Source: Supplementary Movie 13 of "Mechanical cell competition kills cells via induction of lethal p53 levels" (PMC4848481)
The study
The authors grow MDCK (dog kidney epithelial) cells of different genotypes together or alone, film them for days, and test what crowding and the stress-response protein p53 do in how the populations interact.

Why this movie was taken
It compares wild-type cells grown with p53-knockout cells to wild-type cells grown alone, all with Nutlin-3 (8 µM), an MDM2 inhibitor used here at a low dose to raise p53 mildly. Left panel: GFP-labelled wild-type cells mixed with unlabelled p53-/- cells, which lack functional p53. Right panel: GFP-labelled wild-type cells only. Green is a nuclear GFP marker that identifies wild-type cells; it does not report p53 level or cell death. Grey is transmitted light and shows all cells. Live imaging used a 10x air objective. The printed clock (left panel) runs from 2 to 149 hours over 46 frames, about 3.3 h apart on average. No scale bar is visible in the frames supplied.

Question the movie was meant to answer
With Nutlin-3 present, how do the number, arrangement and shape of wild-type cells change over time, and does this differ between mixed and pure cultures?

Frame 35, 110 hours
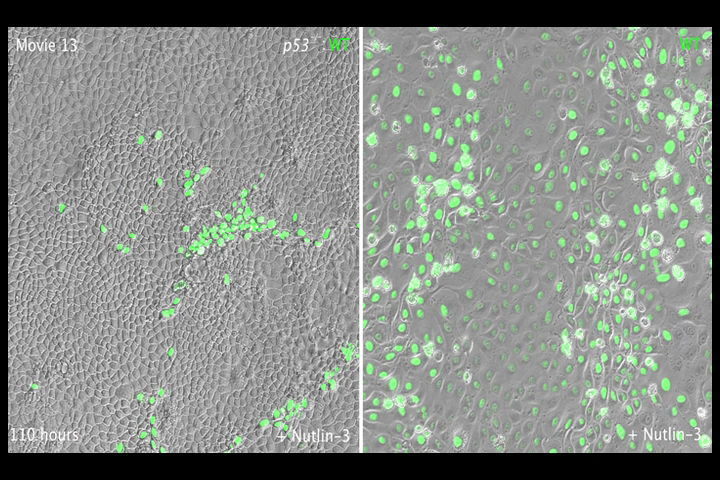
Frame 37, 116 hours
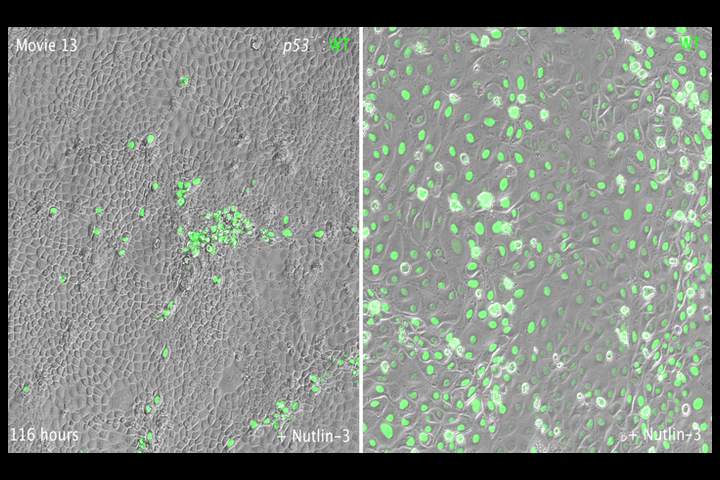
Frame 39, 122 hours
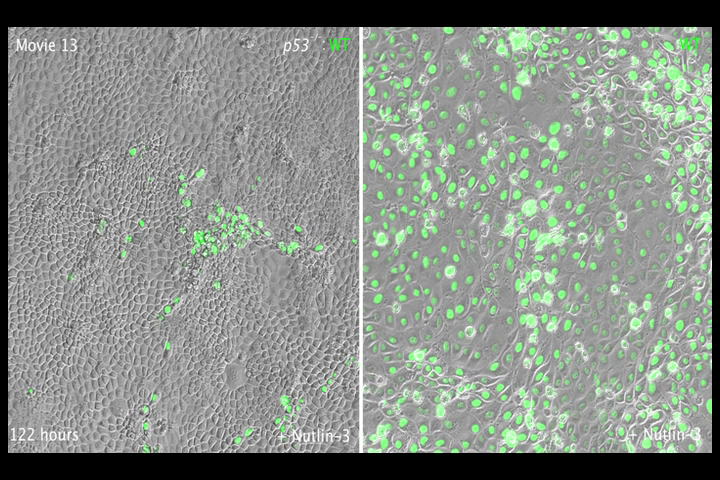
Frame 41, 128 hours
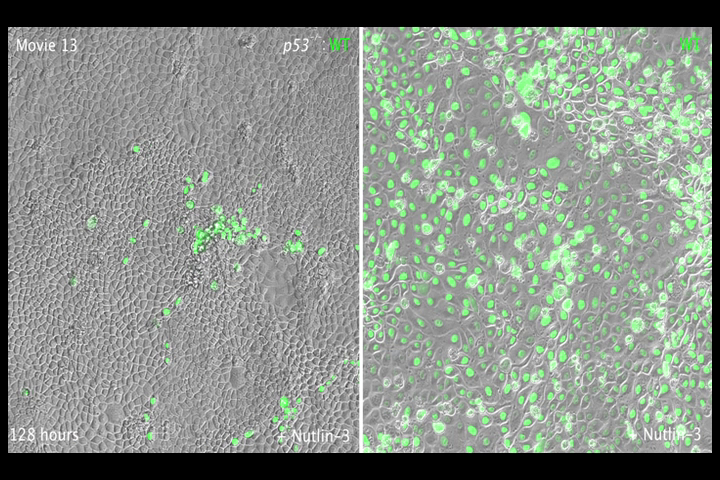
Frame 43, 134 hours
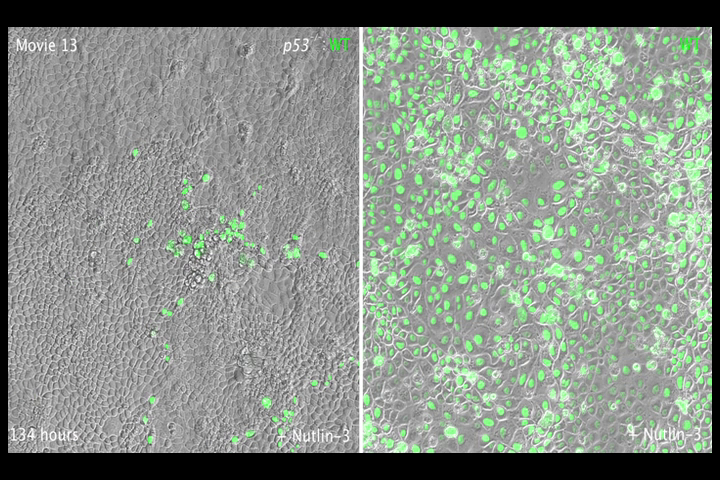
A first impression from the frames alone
Pure wild-type sheet passes from flat, damaged tissue to dense cobblestone despite Nutlin-3. Seen: broad cells and many rounded bodies at 110-116 hours give way to close-packed cells across most of the view by 146-149 hours. Established: Nutlin-3 resistance can arise through loss of p53 function, and drug activity may decline in long cultures. Inference: inflow certainly contributes, but the change could also mark recovered proliferation or selection of weak p53 responders, meaning competition within the nominally pure population. Only one field is shown.

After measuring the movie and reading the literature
Drug-stalled kidney cell sheet starts growing again
In one filmed field, a sheet of normal dog kidney cells kept sparse by a p53-raising drug more than doubled in cell number in the last day and a half and became tightly packed, and the film cannot tell whether the drug's effect faded, less sensitive cells took over, or cells moved in.

What cannot be tested comes first: this movie gives no measure of division, inflow, lineage, p53 or active drug, and my flow measurement failed because cells move too far between frames. The change is seen; its cause is inferred, from one field.

Wild-type MDCK cells in low-dose Nutlin-3 first behave as the paper says. The pure culture fills the field as a thin sheet of broad cells and then stalls: 421 nuclei at 74 h and 445 at 113 h, with a dip to 357 at 101 h. Nuclei then rise to 811 at 134 h and 960 at 149 h, at first doubling in about 24 h, and median spacing falls by a third. The rise holds at 4 of 4 detection thresholds, and the frames are distinct. The observation is right.

Its described route is only partly right. Compact cells appear early at the top and right, yet 16 of 16 sectors grow, the core about doubles, and the right-hand column is among the slowest. Some inflow is likely but not shown. Damage does not clear: bright bodies remain, and broad cells persist at 149 h.

Regained division is the simplest source of the gain. The drug effect may have faded: medium was changed every 2-3 days, and for this assay the Methods do not say that Nutlin-3 was renewed; in fibroblasts p53 is almost back to baseline after 48 h in nutlin-3a. Or weak responders may have grown through, as in MCF-7 cultures, where non-arrested cells overwhelm the culture. Field-wide growth slightly favours the first; coexisting flat and compact cells favour the second. Against a fading drug, wild-type cells in the mixed panel decline at an unchanged pace, though p53-/- neighbours still squeeze them.

The paper prints the result without discussing it: Supplementary Fig. 8b shows the compact sheet at 149 h under a title about flattening, while the density plot stops at about 66 h. On an approximate, unregistered scale the final pure density is near 1.2 x10^-3 per µm2, about Fig. 5e's value for competing losers, against 0.36 for pure culture. If so, low density and crowding sensitivity may not be stable over the film. This does not overturn the competition result: mixed wild-type counts fell from 201 at 62 h to 69 at 113 h, before the recovery.

Neither of two other movies opened shows a rebound, and neither is a true repeat. Fresh-drug replacement, p21 staining of flat and dense zones, and rechallenge of late cells would separate the explanations.

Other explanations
1. Outgrowth of weak p53 responders, about 30%. FOR: coexisting flat and compact cells; by my arithmetic a few percent of starting cells doubling every 20 h could reach this number by 149 h while sensitive cells die; precedent in other Nutlin cultures. AGAINST: no discrete expanding colonies; sector counts near Poisson (Fano 0.6-1.6), though motile cells could mix; GFP brightness is clustered (neighbour correlation 0.46-0.58) but was already 0.58 at 107 h and hardly relates to spacing (0.05-0.15), so it does not mark winners. 
2. Inflow or redistribution as the main cause, about 20%; some contribution likely. FOR: compaction seen early at top and right, border ahead of core from 125 h. AGAINST: 16 of 16 sectors grow and the core about doubles; a large outside reservoir is needed; the right column grows slowly. Not excluded, because flow was unmeasurable. 
3. Contamination by unlabelled p53-/- cells, under 3%: most compact cells inspected carry green nuclei, some dim. 
4. Counting or focus artefact, under 2%: focus contrast rises late, but 4 of 4 thresholds agree and the printed 149 h still shows packing.

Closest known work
Nearest: PMC3191182 (opened): in MCF-7 cells under 5 µM nutlin-3a, large flat cells coexist with cells that do not arrest, and the latter overwhelm the culture. Same: mixed phenotype and overgrowth in continued drug. Differs: cancer line, no time-lapse, no density or competition reading. What is left as new: the timed plateau and rebound in one field of pure wild-type MDCK sheet, and its bearing on this competition model. PMC5215675 (opened): in fibroblasts with human TP53, 10 µM nutlin-3a enlarges and flattens wild-type cells, p53 returns nearly to basal by 48 h, and mixed-response TP53-mutant lines show proliferating clonal regions among enlarged arrested cells. Same: precedent for both routes. Differs: fibroblasts, genotyped. PMC4511643 (opened): MDCK (2 of 169 clones) and other lines contain sub-clones eliminated by parental cells. Same: hidden heterogeneity. Differs: no Nutlin. PMC8137148 (opened): pure MDCK wild-type and scribKD growth to homeostatic density; no Nutlin in passages read. PMC9019186 and PMC5216791 (not opened, abstracts): acquired nutlin resistance. My searches found no paper on late recovery of pure wild-type MDCK in Nutlin-3.

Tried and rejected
Block-matching flow to measure inflow: fails at 3 h spacing, no conclusion. GFP brightness as a clonal mark: clustered throughout, unrelated to packing. Grey-texture autocorrelation to compare packing with p53-/- cells: no usable peak in the pure panel. Movie 14 as a repeat: level, but dense primary cells at the start. Mixed panel as a test of drug loss: decline unchanged, which goes against a lapse, but compression confounds it, and Fig. S8a shows the wild-type patch also shrinking without drug. "Spreading from upper and side regions" as a front: not supported, since all sectors grow and the right column is slow.

